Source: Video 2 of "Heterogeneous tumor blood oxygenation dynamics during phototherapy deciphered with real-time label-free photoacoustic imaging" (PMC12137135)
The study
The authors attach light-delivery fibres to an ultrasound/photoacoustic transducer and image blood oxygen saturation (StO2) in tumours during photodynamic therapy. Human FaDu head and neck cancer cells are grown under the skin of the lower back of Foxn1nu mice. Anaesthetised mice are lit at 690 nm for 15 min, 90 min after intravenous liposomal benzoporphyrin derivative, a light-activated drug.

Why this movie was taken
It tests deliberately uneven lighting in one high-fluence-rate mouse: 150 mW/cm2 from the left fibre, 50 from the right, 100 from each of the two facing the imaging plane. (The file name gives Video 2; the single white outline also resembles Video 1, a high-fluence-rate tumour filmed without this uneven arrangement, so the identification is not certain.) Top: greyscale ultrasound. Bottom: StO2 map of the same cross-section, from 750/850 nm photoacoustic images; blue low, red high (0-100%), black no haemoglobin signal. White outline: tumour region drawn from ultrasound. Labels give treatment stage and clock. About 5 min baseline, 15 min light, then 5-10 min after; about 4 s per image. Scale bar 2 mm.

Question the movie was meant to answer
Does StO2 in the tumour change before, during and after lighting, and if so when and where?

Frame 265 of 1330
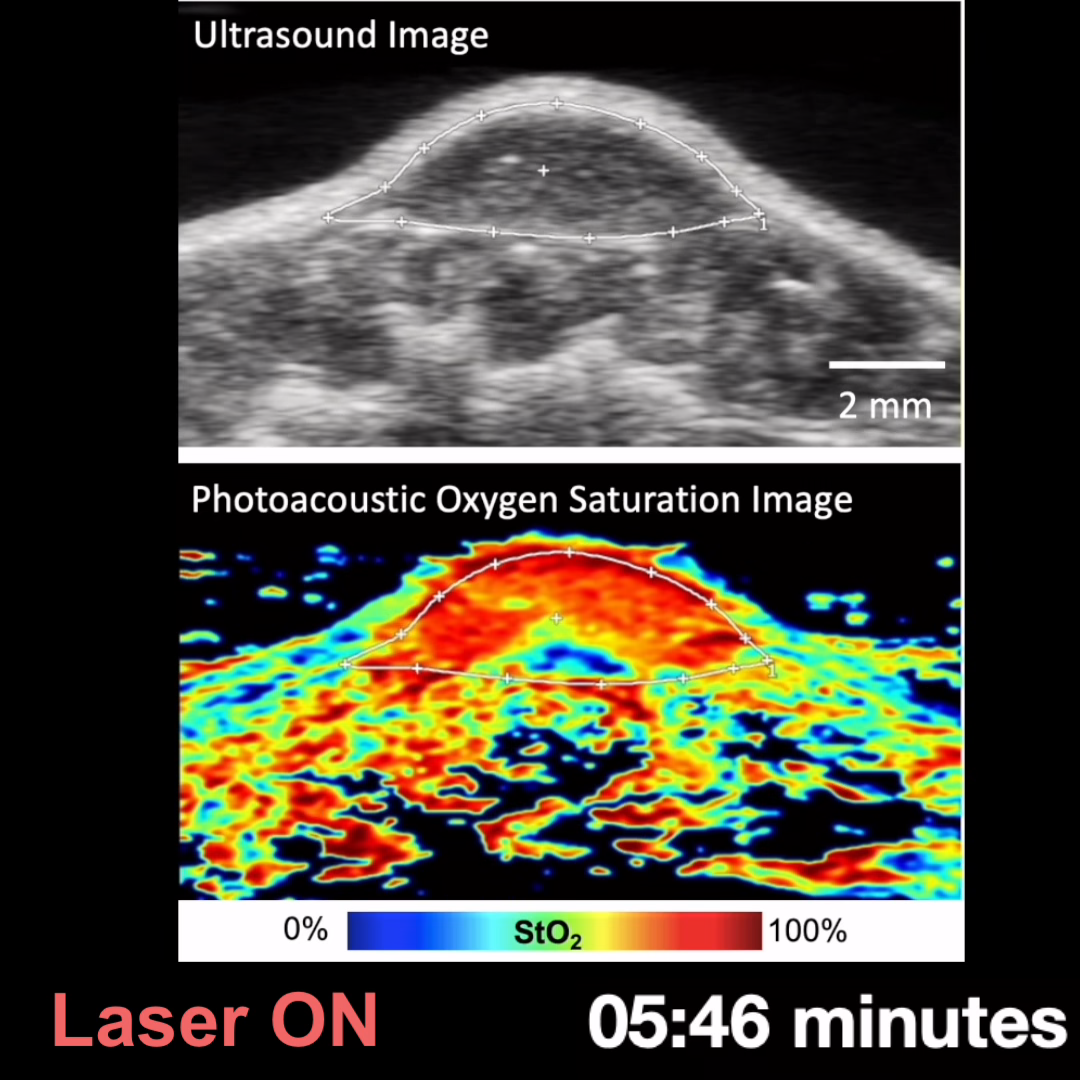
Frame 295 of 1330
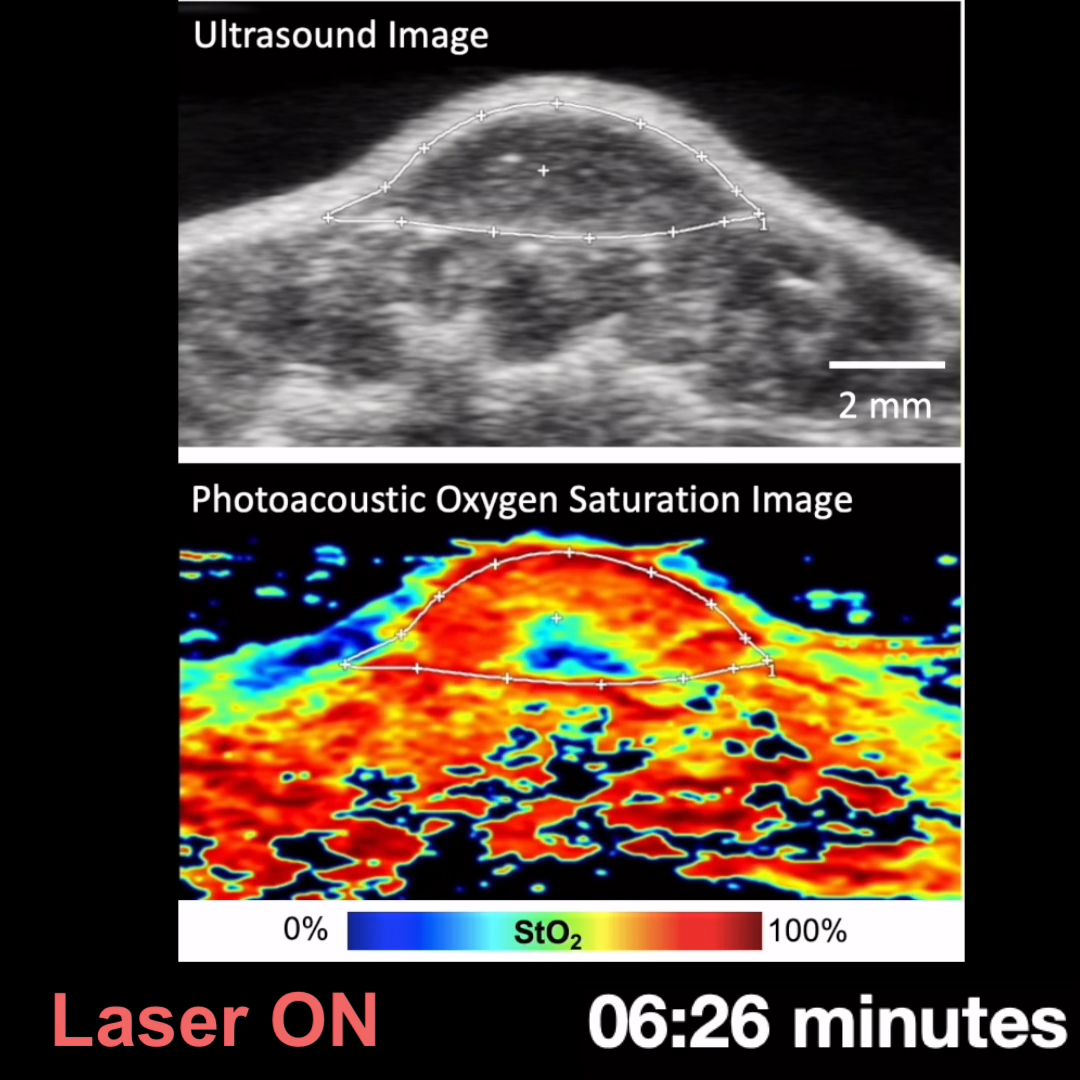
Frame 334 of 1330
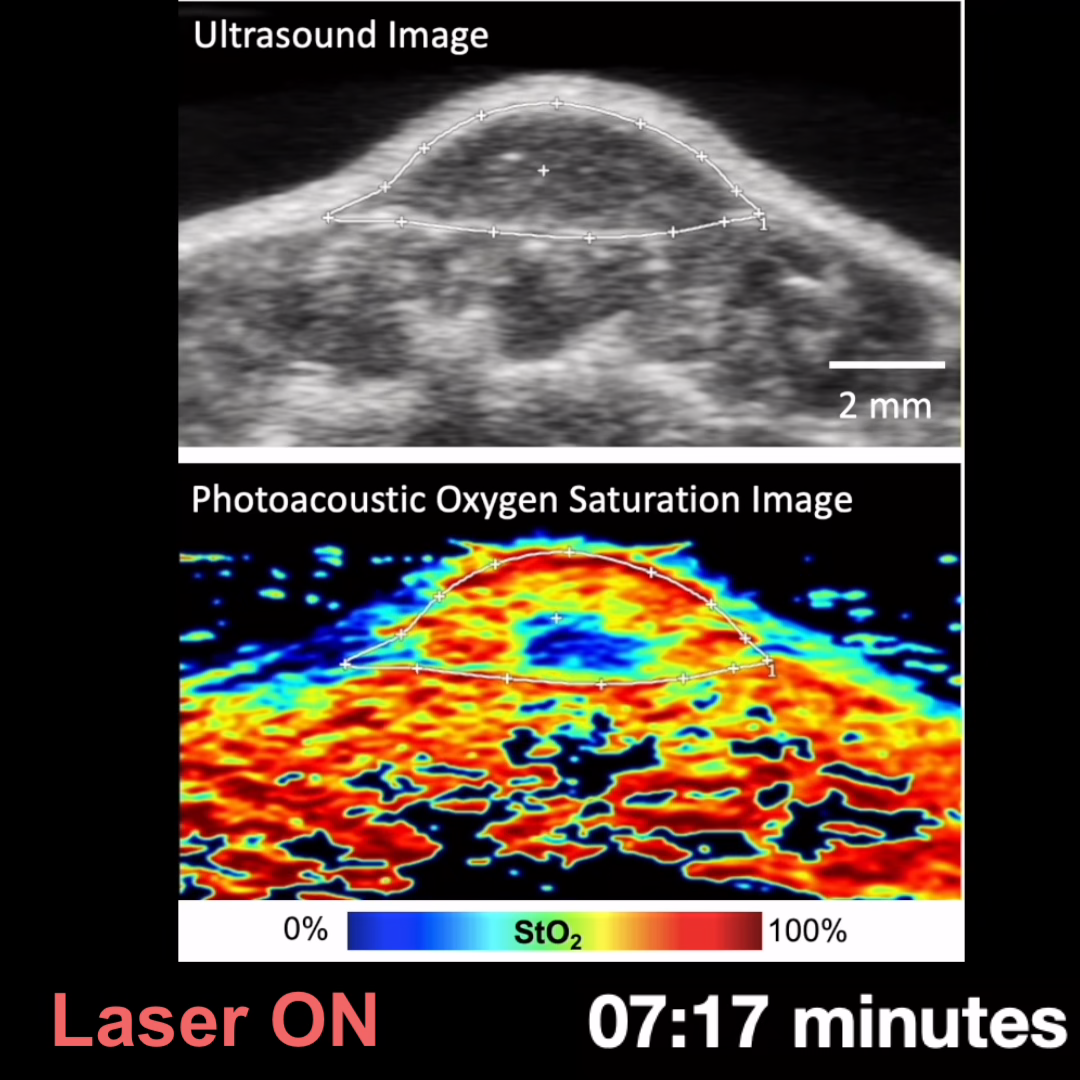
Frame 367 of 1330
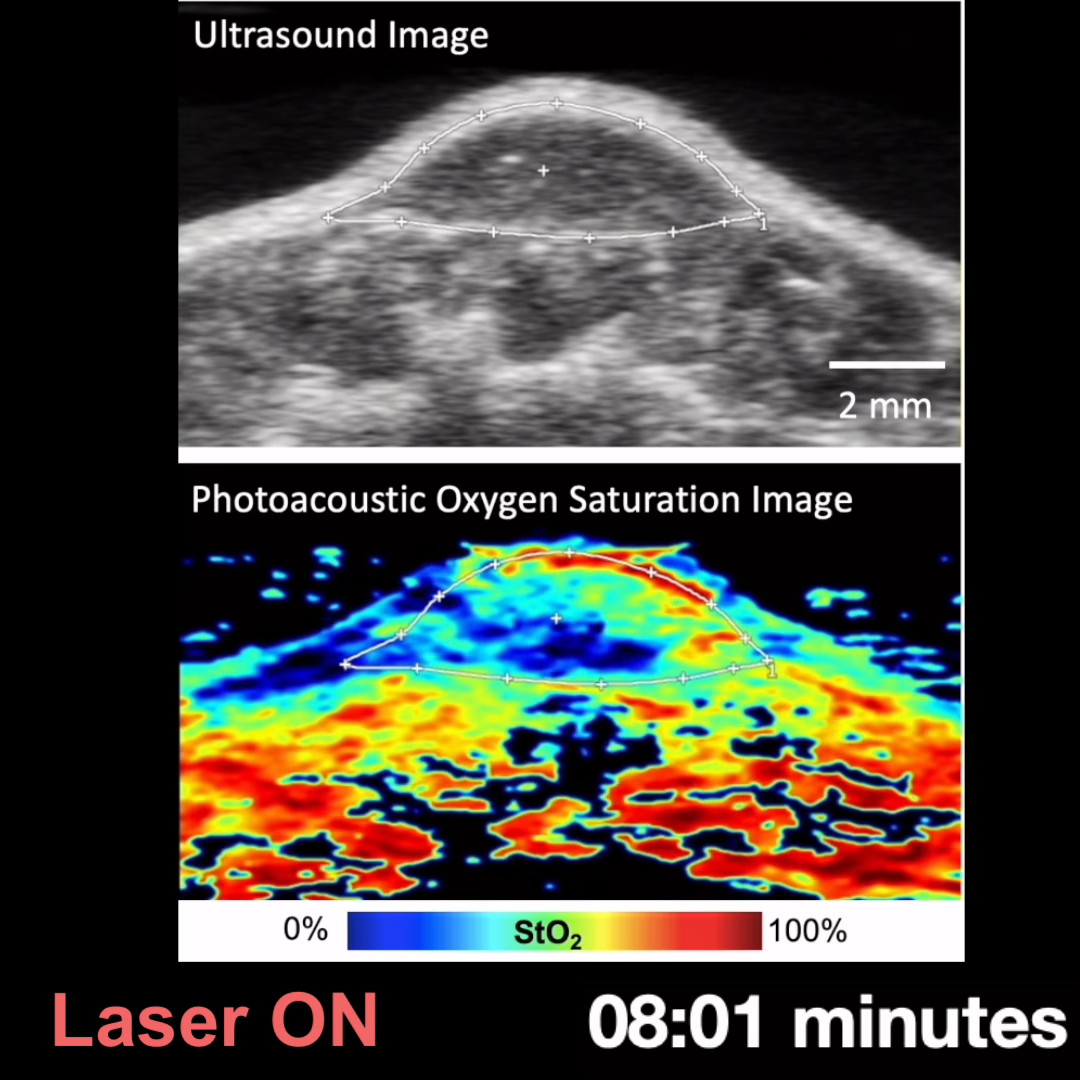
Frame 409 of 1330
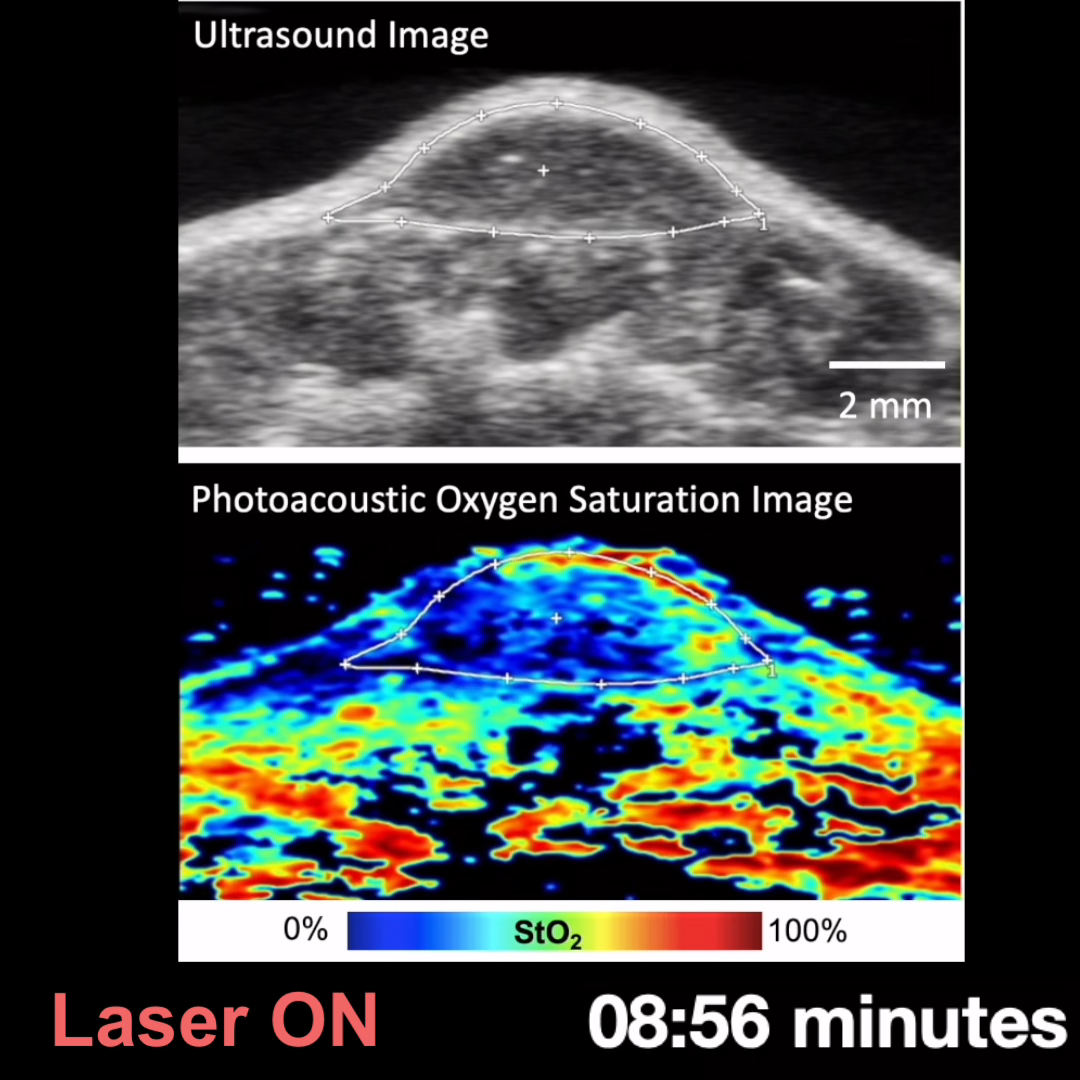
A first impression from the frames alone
Several compartments change left first, which reopens the uneven-light reading. Seen: the deep host rise starts on the left; left skin falls by 6:13 and right skin about a minute later; the left tumour half passes its midpoint at about 7:44 and the right at 8:08; late host loss is deeper on the left, while the deepest right blood largely survives. The notes treated the tumour lag alone as too small for uneven light. Four events in the same order are harder to dismiss. Inference: if collapse needs an accumulated light dose, a stronger left fibre would shorten the delay without sparing the right, and scatter plus the two 100 mW/cm2 fibres would blunt the difference inside the mass. Lag is clearest in skin, nearest the side fibres, as a dose difference would predict. Against it, the first step is equal on both sides and the final floor is the same; better right-sided vessels could also give this order.

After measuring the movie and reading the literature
Left-first oxygen loss in a nominally evenly-lit tumour
In one treated mouse tumour, blood oxygen at the left edge and skin fell one to two minutes before the right, but this movie shows the standard-light mouse under a swapped file name, so the planned uneven lighting cannot explain it and the cause is untested.

The first reader saw several compartments change on the left before the right and asked whether this revives the uneven-light reading. In this one movie the order is real: left first in 5 of 5 falling region pairs and 2 of 2 rising ones. Skin half-falls at 6:53 left and 8:40 right, outer tumour at 7:28 and 8:51, tumour halves at 7:44 and 8:14, deep bed at 10:00 and 10:35. These pairs belong to one animal and are not independent evidence.

The lag is confined to the flanks. Mirror-paired pixels show none near the midline and 1.6-2.2 minutes far out; over all pairs only 61% favour left-first. The central base beside the blue core also falls early, and the latest tissue is a patch inside the right edge. The deeper left bed loss partly restates a lower baseline.

The uneven-light reading fails at its premise. Outline, images and trace shape match Fig. 3, the standard high-rate mouse. The file named Video S1 carries Fig. 6's half outlines and right sparing, while the captions say the reverse. The file names are swapped.

The truly uneven movie is then a comparison, with one mouse per setting. Its first drop is 8.0 points left and 3.0 right, against 14.6 and 15.8 here. That argues against a large imbalance here. But its half-to-half lag, 0.55 minutes, is almost the same as here, so delay alone cannot tell even from uneven light. A modest accidental imbalance remains possible because only the sum of the fibres was controlled.

The muscle bed slides sideways at 5:30-5:45, but tumour and skin hardly do, and the bed rise starts about 15 seconds earlier. Motion does not make the fall lags.

The likeliest remaining account is uneven vessels, drug or geometry, which the authors list as possible reasons for a non-uniform response. It is inferred, not tested. Better right-sided vessels are weakly supported: late fall goes with recovery on the right overall, but not on the left, nor in the right outer part where the lag is largest. In another nominally even tumour, at low rate, the right loses more.

What is useful is the correction: the movie names are swapped, and this order is not a result of the 150/50 arrangement. The idea that early drop and later delay report different things needs more mice and measured per-fibre output.

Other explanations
A. Deliberate 150/50 light: ruled out by file identity; about 3%.

B. Accidental imbalance between fibres; about 30%. For: only the sum of four fibres was held within 5 mW/cm2 of target; lags are largest in skin and outer tumour; delays from light-on differ about 1.5x (outer tumour) and 1.9x (skin), calculated; the uneven mouse shows a similar half lag. Against: symmetric first drop, equal tumour floor; but the drop could saturate and the floor is compressed in display.

C. Uneven drug, tilt or distance: not measurable; part of the 65% and not separable from vessel supply.

D. Motion or display artefact: under 5% for the fall lags. It may shape the bed-rise map.

E. Four independent confirmations of a light effect: rejected. One mouse; neighbouring regions on a side share light path and supply.

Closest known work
Nearest: PMC12137135 (source, opened). Fig. 6 shows left-first, left-deeper loss under known 150/50 light; Fig. 3 shows this mouse averaged. Left as new: only the side-by-side timing of skin, tumour flanks and bed in the Fig. 3 mouse.

PMC2364783 (opened, passages): in rat liver HbSat falls most where light dose is highest, with vascular shutdown. Same dose idea; point probe, normal liver.

PMC12946672 (opened, passages): sO2 maps and ROI traces of window-chamber vessels during vascular PDT; no side-to-side delay in the passages read.

PMC7353010 (opened, passages): irradiance affects tumour flow decline; bulk measure. It cites Busch 2009 on intratumour heterogeneity, not read.

PMC2362794, PMC3356280: search openings only; BPD vessel damage, and tumour flow by mouse strain.

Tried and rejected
Motion as cause of the fall lags: rejected. Smooth left-to-right ramp: rejected. Higher starting StO2 explains delay: rho 0.14 overall, 0.25 left, 0.11 right, weak. Late fall marks better recovery: right side only, and lost in the right outer part, rho 0.10. Delay as a mark that separates even from uneven light: fails, half lags 0.5 and 0.55 min. Bed rise as a general response: no comparable deep rise was measured in the other movie, where much of the bed has no signal; its right-bed half-fall time (4.97 min) is noise at light-on. First colour script returned nothing; replaced by a check. My trace reads about 14% where Fig. 3a reads about 20%.

